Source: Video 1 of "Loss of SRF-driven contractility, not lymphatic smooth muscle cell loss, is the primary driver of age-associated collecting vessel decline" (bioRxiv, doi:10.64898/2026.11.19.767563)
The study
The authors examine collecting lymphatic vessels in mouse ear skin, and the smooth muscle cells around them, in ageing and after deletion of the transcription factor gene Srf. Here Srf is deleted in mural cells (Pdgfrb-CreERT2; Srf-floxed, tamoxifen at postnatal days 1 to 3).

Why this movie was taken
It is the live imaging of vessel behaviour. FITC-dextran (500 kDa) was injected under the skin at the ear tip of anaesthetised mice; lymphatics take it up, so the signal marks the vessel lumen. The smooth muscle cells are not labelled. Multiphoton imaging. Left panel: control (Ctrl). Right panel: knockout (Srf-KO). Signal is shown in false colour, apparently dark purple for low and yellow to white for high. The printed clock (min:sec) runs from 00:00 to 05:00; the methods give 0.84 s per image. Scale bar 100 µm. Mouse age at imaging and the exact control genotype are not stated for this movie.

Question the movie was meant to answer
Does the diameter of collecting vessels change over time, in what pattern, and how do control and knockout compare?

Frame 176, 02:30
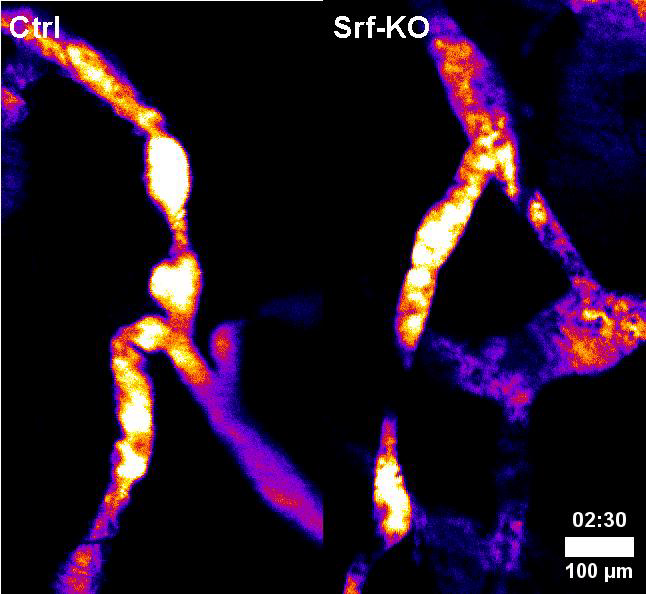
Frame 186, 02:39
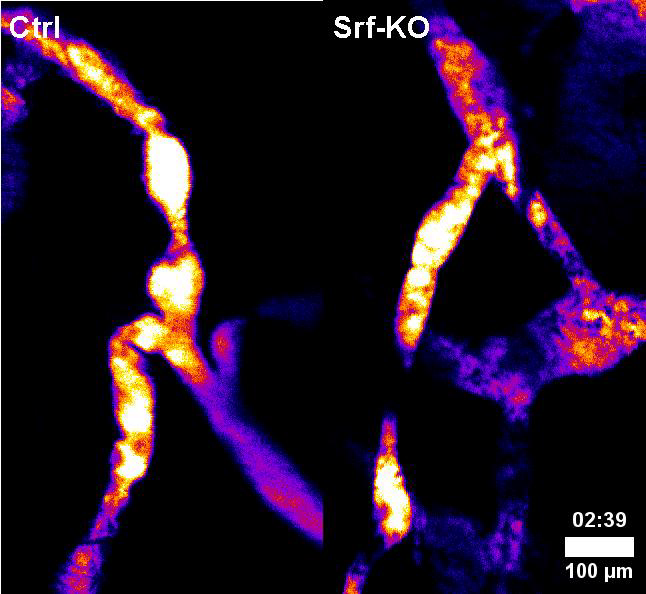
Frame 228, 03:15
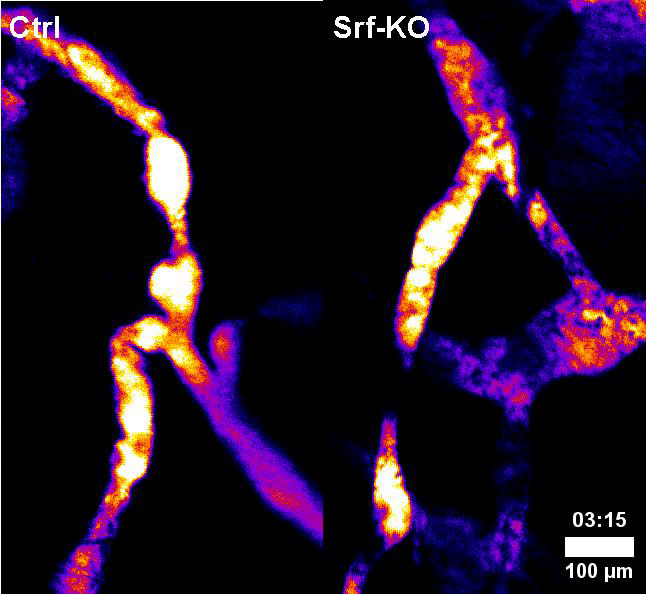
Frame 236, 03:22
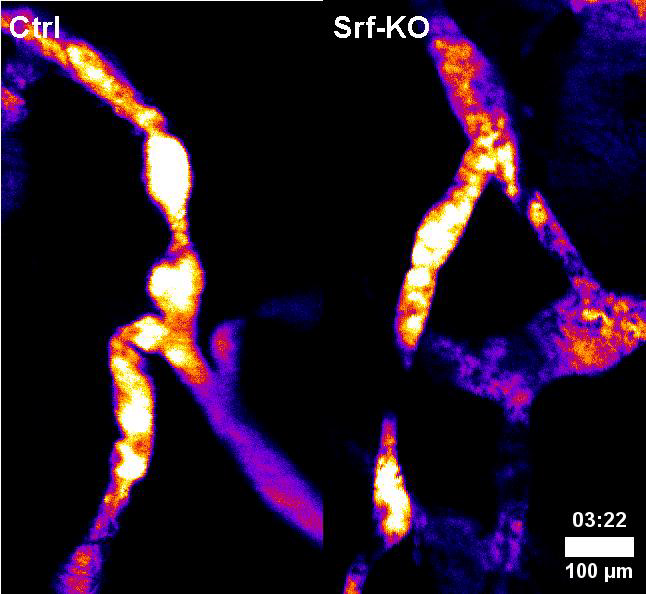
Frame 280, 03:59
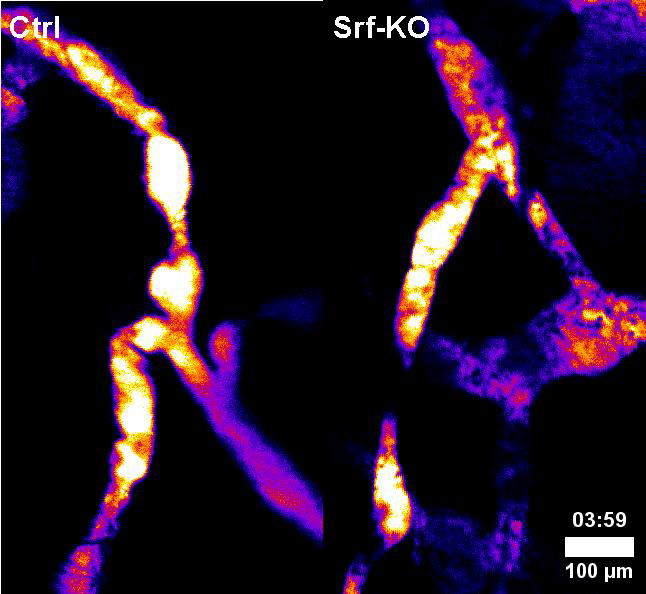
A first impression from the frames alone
Trunk and descending branch lose and regain entrainment. The descending branch leads at 02:05 while the trunk dips only about 4%, beats alone at 03:31, and is skipped when the trunk contracts strongly at 03:44. It follows late and weakly near 04:00, then rejoins at 04:18. The branch had fired about 13 s before the skipped beat, so refractoriness or intermittent block at the branch point is plausible. When the branch leads or is strong (02:05, 04:34) the trunk is shallow, hinting that the site of origin affects stroke depth. In other work coupled collectors usually follow one pacemaker, so intermittent block in a control vessel is worth a second look.

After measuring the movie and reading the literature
Lymph vessel arms skip each other's beats
In one control lymph vessel, the main stretch and a side arm squeezed together on 12 of 16 beats, but once each squeezed without the other, and twice neither followed a third arm that usually squeezed first.

What could not be tested comes first: no calcium, voltage, pressure or gap-junction test exists here, only one branched control vessel was filmed, and its arms leave the field. The pattern is seen; its cause is inferred.

Collecting lymphatics pump by contractions that usually spread quickly along their muscle. The first reader saw the trunk and descending arm of a control ear vessel part and rejoin. I mapped lumen width along each arm, and all five named beats are as described. At 02:05 the arm narrows 8.8% and the trunk 2.8%, arm first by 1.1 s. At 03:31 the arm contracts without the trunk; at 03:44 the trunk contracts 9.4% and the mid arm does not; at 04:00 the arm follows weakly; at 04:18 both beat. Quiet frames never exceed 0.75% in these segments. Opposed wall motion, steady sharpness and the still knockout panel exclude drift.

The maps add a third arm. The lower-right arm contracts 16 times: both others follow in 12, the trunk alone in 1, the descending arm alone in 1, neither in 2. So at 03:31 the arm was not alone. The third arm's onset is earliest throughout, though beyond one frame in only 9 of 13 trunk beats and 12 of 13 descending-arm beats. It lies at the panel edge, and an in-panel area measure confirms 15 of its 16 events, some narrowly. At 03:44 the descending arm contracts as far as its elbow and fails just beyond; 03:31 is the mirror image (2 events). This does not place the block at the branch point.

The interpretation is partly supported. Skips with a known preceding beat came after 13.8-15.2 s, generally earlier than successes (p=0.044 per arm, two skips each, post hoc). But successes also came after 14.6-15.0 s, and weak strokes after 20.6 and 29.2 s, so simple refractoriness does not suffice. The arm leads the trunk by over a frame in only 1 of 12 shared beats, and the proposed effect on trunk depth fails (rho -0.01). Delays of 0.2-2.9 s over about 283 um are mostly slower than reported 8-10 mm/s waves. Loose coupling fits; stretch by displaced lymph and separate pacemakers remain open.

The paper calls control pumping regular, yet Fig 5b, read by eye, matches 13 of 13 descending-arm beats, with the skip visible. Supplementary Figure 1 is unrelated.

Imperfect entrainment, more so in vivo, is recognised, and >80% coordination has been cited; 12 of 16 is unremarkable beside it. Two key papers were inaccessible. This is a measured new case of a known kind, in one vessel.

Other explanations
1. Separate pacemakers in each arm that mutually entrain, without R3 driving (about 30%). For: at 02:05 the arm leads the trunk; lags vary; at 03:31 mid arm contracts with little at its proximal end. Against: every L3 and trunk beat measured follows an R3 beat within ~3.2 s. Barely separable from the best explanation.
2. Hydraulic/stretch triggering, as the coupling signal within either of the above (about 30%). For: delays of seconds over ~280 um are mostly far slower than the 8-10 mm/s waves reported (PMC7600536); R1 widens 2-13% around beats. Against: the trunk's own ejection also widens R1, so cause and effect are not separable.
3. Passive narrowing of L3 at 03:31 (about 5%): depth is that of active strokes and both walls move in.
4. Focal drift or motion (under 3%): the first reader's refuting condition was simultaneous onset on every beat with drift explaining the misses; neither holds.
5. Ketamine/xylazine and taping of the ear may lower coupling; not testable here.

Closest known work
Nearest opened: PMC12148206 (passages): variable entrainment between adjacent lymphangions, less complete in vivo than ex vivo; converging branches complicate in vivo readings; a cited model has refractoriness and arrhythmic patterns. Differs: its own data are unbranched rat mesenteric segments.
PMC4742072 (passages): cites Zawieja et al. for >80% coordination of rat mesenteric lymphangions in situ and similar propagation in branching vessels; models a 0.5 s junction delay. Our 12 of 16 is close to that figure. Differs: model.
PMC7600536 (passages): mouse popliteal vessels, 8-10 mm/s waves, mostly one dominant pacemaker in controls; Cx45 loss gives several pacemakers and cut-off waves. Differs: here a control ear vessel with a branch.
PMC12425481 (passages): lymphatic muscle as pacemaker; nothing on branches in the passages read.
PMC9787391 (opened): the measurement avoids branch points.
PMC1159373 and PMC6771293 (most pertinent primary papers): tried, not available, so not checked.
Left as new: a per-beat three-arm record at one mouse ear branch.

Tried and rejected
- Focal drift, motion, frame duplication: rejected.
- Clean refractory threshold: rejected; intervals overlap.
- 'Leading/strong branch gives shallow trunk': no correlation.
- 'R3 leads every beat' as a strong claim: narrowed, 9 of 13 trunk beats beyond one frame.
- Block at the branch point: narrowed to just past the elbow, 2 events.
- Neck stroke depth falling as R3's lead lengthens (rho -0.92, n=13; -0.95 with foot onset): chosen after seeing the data, weaker at the bulbs (T2 -0.59, T1 -0.63; without 02:05 -0.48 and -0.54), so not claimed.
- Conduction velocity: not claimed; 0.86 s frames and raster scanning limit it (onsets were row-corrected).
- Upper vessel: contracts only at frames ~50 and ~213, itself irregular; not pursued.
- Video 2: no branch.

